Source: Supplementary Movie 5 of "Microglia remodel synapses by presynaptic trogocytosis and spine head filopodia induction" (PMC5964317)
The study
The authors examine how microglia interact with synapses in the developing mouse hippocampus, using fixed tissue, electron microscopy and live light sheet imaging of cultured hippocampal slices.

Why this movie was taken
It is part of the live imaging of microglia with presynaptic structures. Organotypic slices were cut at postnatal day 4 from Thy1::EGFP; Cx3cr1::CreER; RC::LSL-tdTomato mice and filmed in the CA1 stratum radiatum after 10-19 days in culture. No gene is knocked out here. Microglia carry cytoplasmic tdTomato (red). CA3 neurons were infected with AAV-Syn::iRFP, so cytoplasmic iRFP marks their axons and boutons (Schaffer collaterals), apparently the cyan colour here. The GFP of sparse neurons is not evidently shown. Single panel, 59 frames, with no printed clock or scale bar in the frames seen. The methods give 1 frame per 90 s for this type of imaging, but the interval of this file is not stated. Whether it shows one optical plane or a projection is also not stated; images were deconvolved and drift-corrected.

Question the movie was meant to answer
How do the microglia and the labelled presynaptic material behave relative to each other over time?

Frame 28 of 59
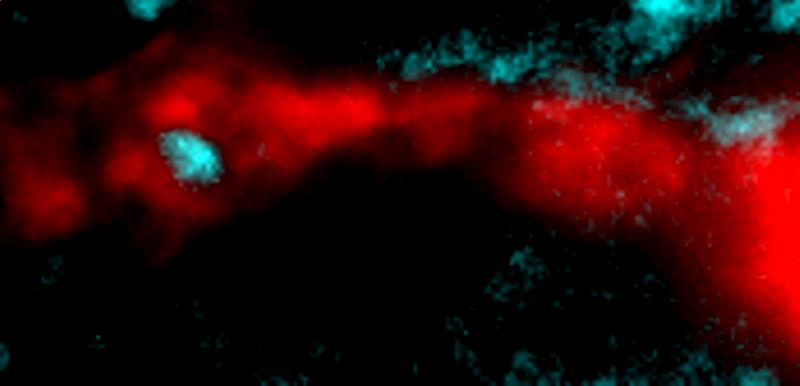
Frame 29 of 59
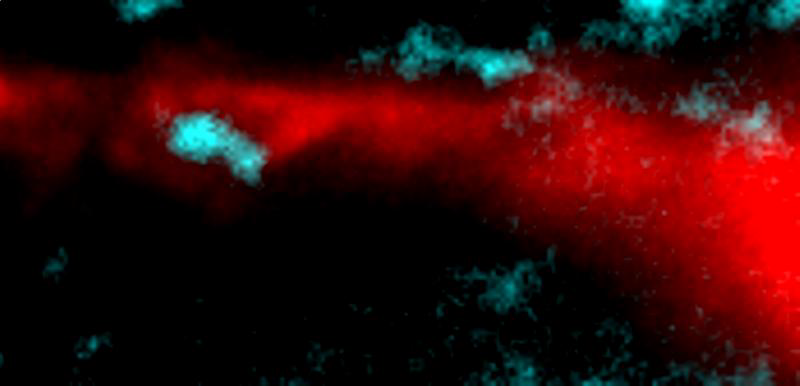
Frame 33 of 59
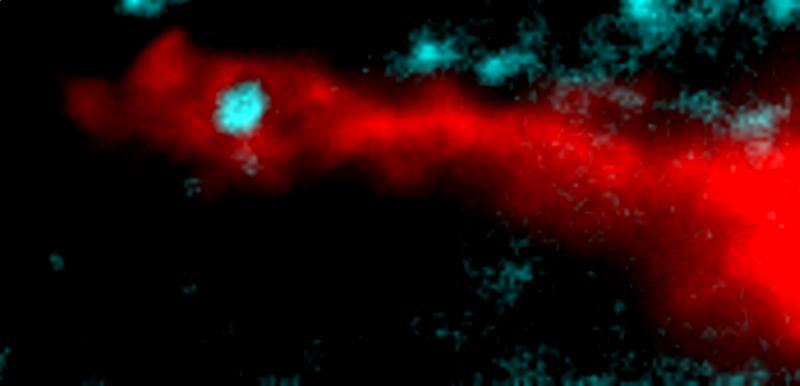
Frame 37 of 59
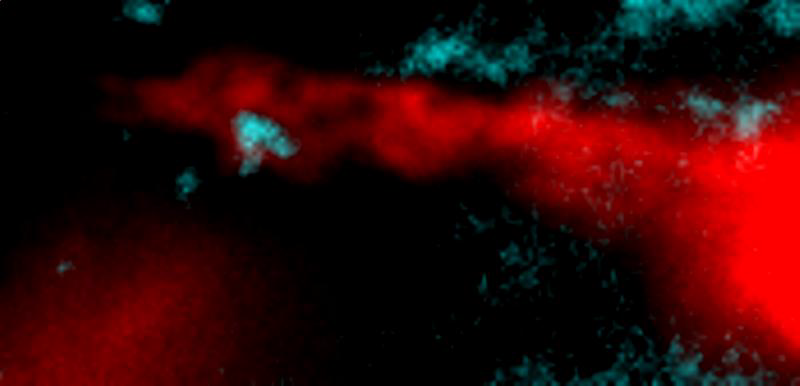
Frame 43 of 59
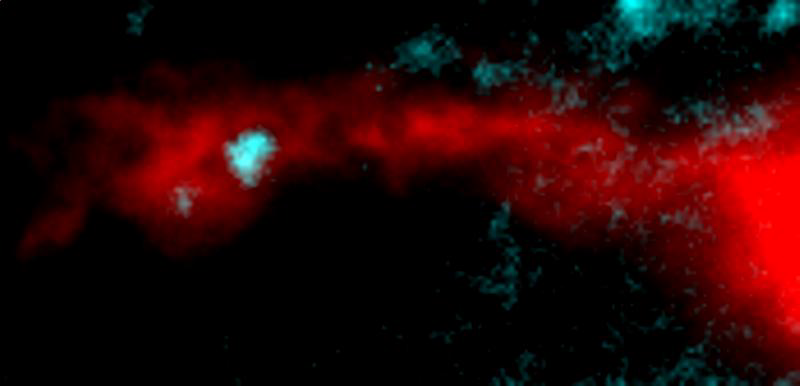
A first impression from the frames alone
The emptied presynaptic site refills and becomes as bright as the original body. Seen: the site holds no clear iRFP body at frames 28-32, a faint speck at frame 33, a small body at frames 34-40, and a large, very bright round body at frames 49-52 resembling frame 1. The cargo is visible inside the microglia for most of this time. Inference: a bouton bitten but not removed could regrow or refill with cytoplasmic iRFP from its axon, so uptake need not eliminate a presynaptic site. Part of the final jump in brightness is shared with other iRFP structures, so focus or field-wide signal contributes. The uneaten bouton returning from another depth is the main alternative.

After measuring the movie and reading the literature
A bitten nerve terminal seems to fill again
In one event, after a brain immune cell carried off glowing material from a nerve ending, the spot went dark for about four to five frames and then lit up to its starting brightness, but the movie cannot tell real refilling from the ending moving back into the imaged depth.

The test that would settle this, adding the site's iRFP over all depths, cannot be run: the movie gives one view per frame. What follows is one event, and the one comparable event does not repeat it.

A microglial process in a cultured slice holds a bright iRFP body from frame 28. The question is what happens at the place it left. The darkness and the return are real in the pixels. The site reads 0-1 in frames 29-32, as blank neuropil does, then 28, 67, 147 and 262 in frames 33-36, 456-761 by 44-48 and 1119-1514 in 49-52, against 1021-1343 in frames 1-4. Excluding the cargo changes nothing. Of 24 recurrent iRFP sites in the movie only this one goes from clear signal to background for four frames or more and returns; none of 29 does so in the knockout movie. One weak site, below the cut, also blinks.

Three facts limit what this means. The site was already dim before the bite, about 200-240, and fell to 32 at frame 16 together with its neighbour without any capture. The last jump, 48 to 49, is shared with unrelated structures, one of which rises threefold, and it saturates. And the body dims again at 57-59. 'As bright as the original' holds on screen but is not recovered volume.

Was the site truly empty? In 29-32 landmarks in two regions look as they did in frames 20-27, when the site could be seen, and little red covers it. Figure 4b is this same event, with insets in the plane chosen for the bouton: empty at 1.5 and 3 minutes, a dot at 15, a bright body at 24. The text says only that material 'remains'; the figure shows the reappearance without naming it.

The main rival survives. At 30 minutes a body is in the inset but not in the main plane. In the knockout movie a punctum vanishes from its spot under a process and returns, while the site that probably lost its body stays dark for 15 frames.

Boutons that vanish and reappear are known in the same kind of slice without reference to microglia, and near attracted microglia after photodamage. What is left as new is following a bitten site through dark and back. I found no report of it.

Judgement: observation confirmed; refilling about 45%, return from depth about 40%. Inflow, bouton identity and function are untested.

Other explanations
1. The bouton was displaced or left the imaged depth and came back; the cargo was part of it or another body (about 40%). For: A swings 10-fold with no capture before frame 28; A and B co-vary (log r 0.73); A dims when red rises at 43 and 57-59 and returns at 44; at 30' Fig. 4b has a body in the inset but not in the main plane; in frames 29-56 A's brightness tracks similarity of the upper-right pattern to frames 2-5 (Spearman 0.69); in Movie 6 a fixed spot (648,113) reads 4-16 at frames 37-39 under a process (one 16) and 482-807 at 41 and 43-45, and the punctum looks pushed aside. Against: the inset star is empty at 1.5' and 3'; 29-32 is zero though landmarks match 20-27; the lower-right pattern does not track A (-0.23) and neither region did before capture (0.21, -0.05).
2. Another bouton, mobile packet or axon segment moved in (about 10%). For: no axon seen; centroid differs by about 10-20 px. Against: it comes back within about half a diameter.
3. Display scaling, clipping or bleaching alone (about 5%). Clipping exaggerates the zero and the top saturates, but bleaching cannot raise signal, and only 1 of 24 sites behaves so.

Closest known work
Nearest: PMC5964317 (opened), the same event; it reads the later body as residue, not recovery.
PMC3693093 (opened, passages): GABAergic boutons in organotypic CA1 appear, disappear and reappear at set places, with volume changes over tens of minutes to hours. Same: a site going dark and returning. Different: inhibitory, no microglia.
PMC7470825 (opened, passages): near-axon photodamage attracts microglia; transient boutons can disappear or reappear within 2 h. Different: photodamage, 10 min interval, no cargo followed together with its site.
PMC7963485 (opened, passages): real-time microglial trogocytosis of Xenopus axons, measured as gain in the microglia; the passages found do not follow the bitten site.
PMC9837165 (abstract only): static EM in macaque retina.
Left as new: following the bitten site after the bite and seeing it go dark and come back, in one event. Five searches (19-21, 27, 28) gave no paper reporting this; weak evidence of absence.

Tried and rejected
Masking by microglial red: rejected for 29-32 (red 0-14), possible for 28, 43, 57-59; over 33-59 red does not predict A (Spearman 0.27, p 0.18). Whole-frame plane change as the cause of the 29-32 loss: not supported by either landmark region, but cannot be excluded without z. Landmark pattern as a depth gauge for the later rise: the two regions disagree (0.69 and -0.23), so not decisive. Routine flicker of sites: not supported (1 of 24 and 0 of 29), with one weak site gapping below the criterion. Spliced or repeated frames: none. A/B ratio: unreliable because cargo enters B's ROI at 43-48. Red texture as focus proxy: flat (0.08-0.13), uninformative. Transfer of cargo back to the site: cargo dims at 33-42 as A appears but is bright again later, so not supported.

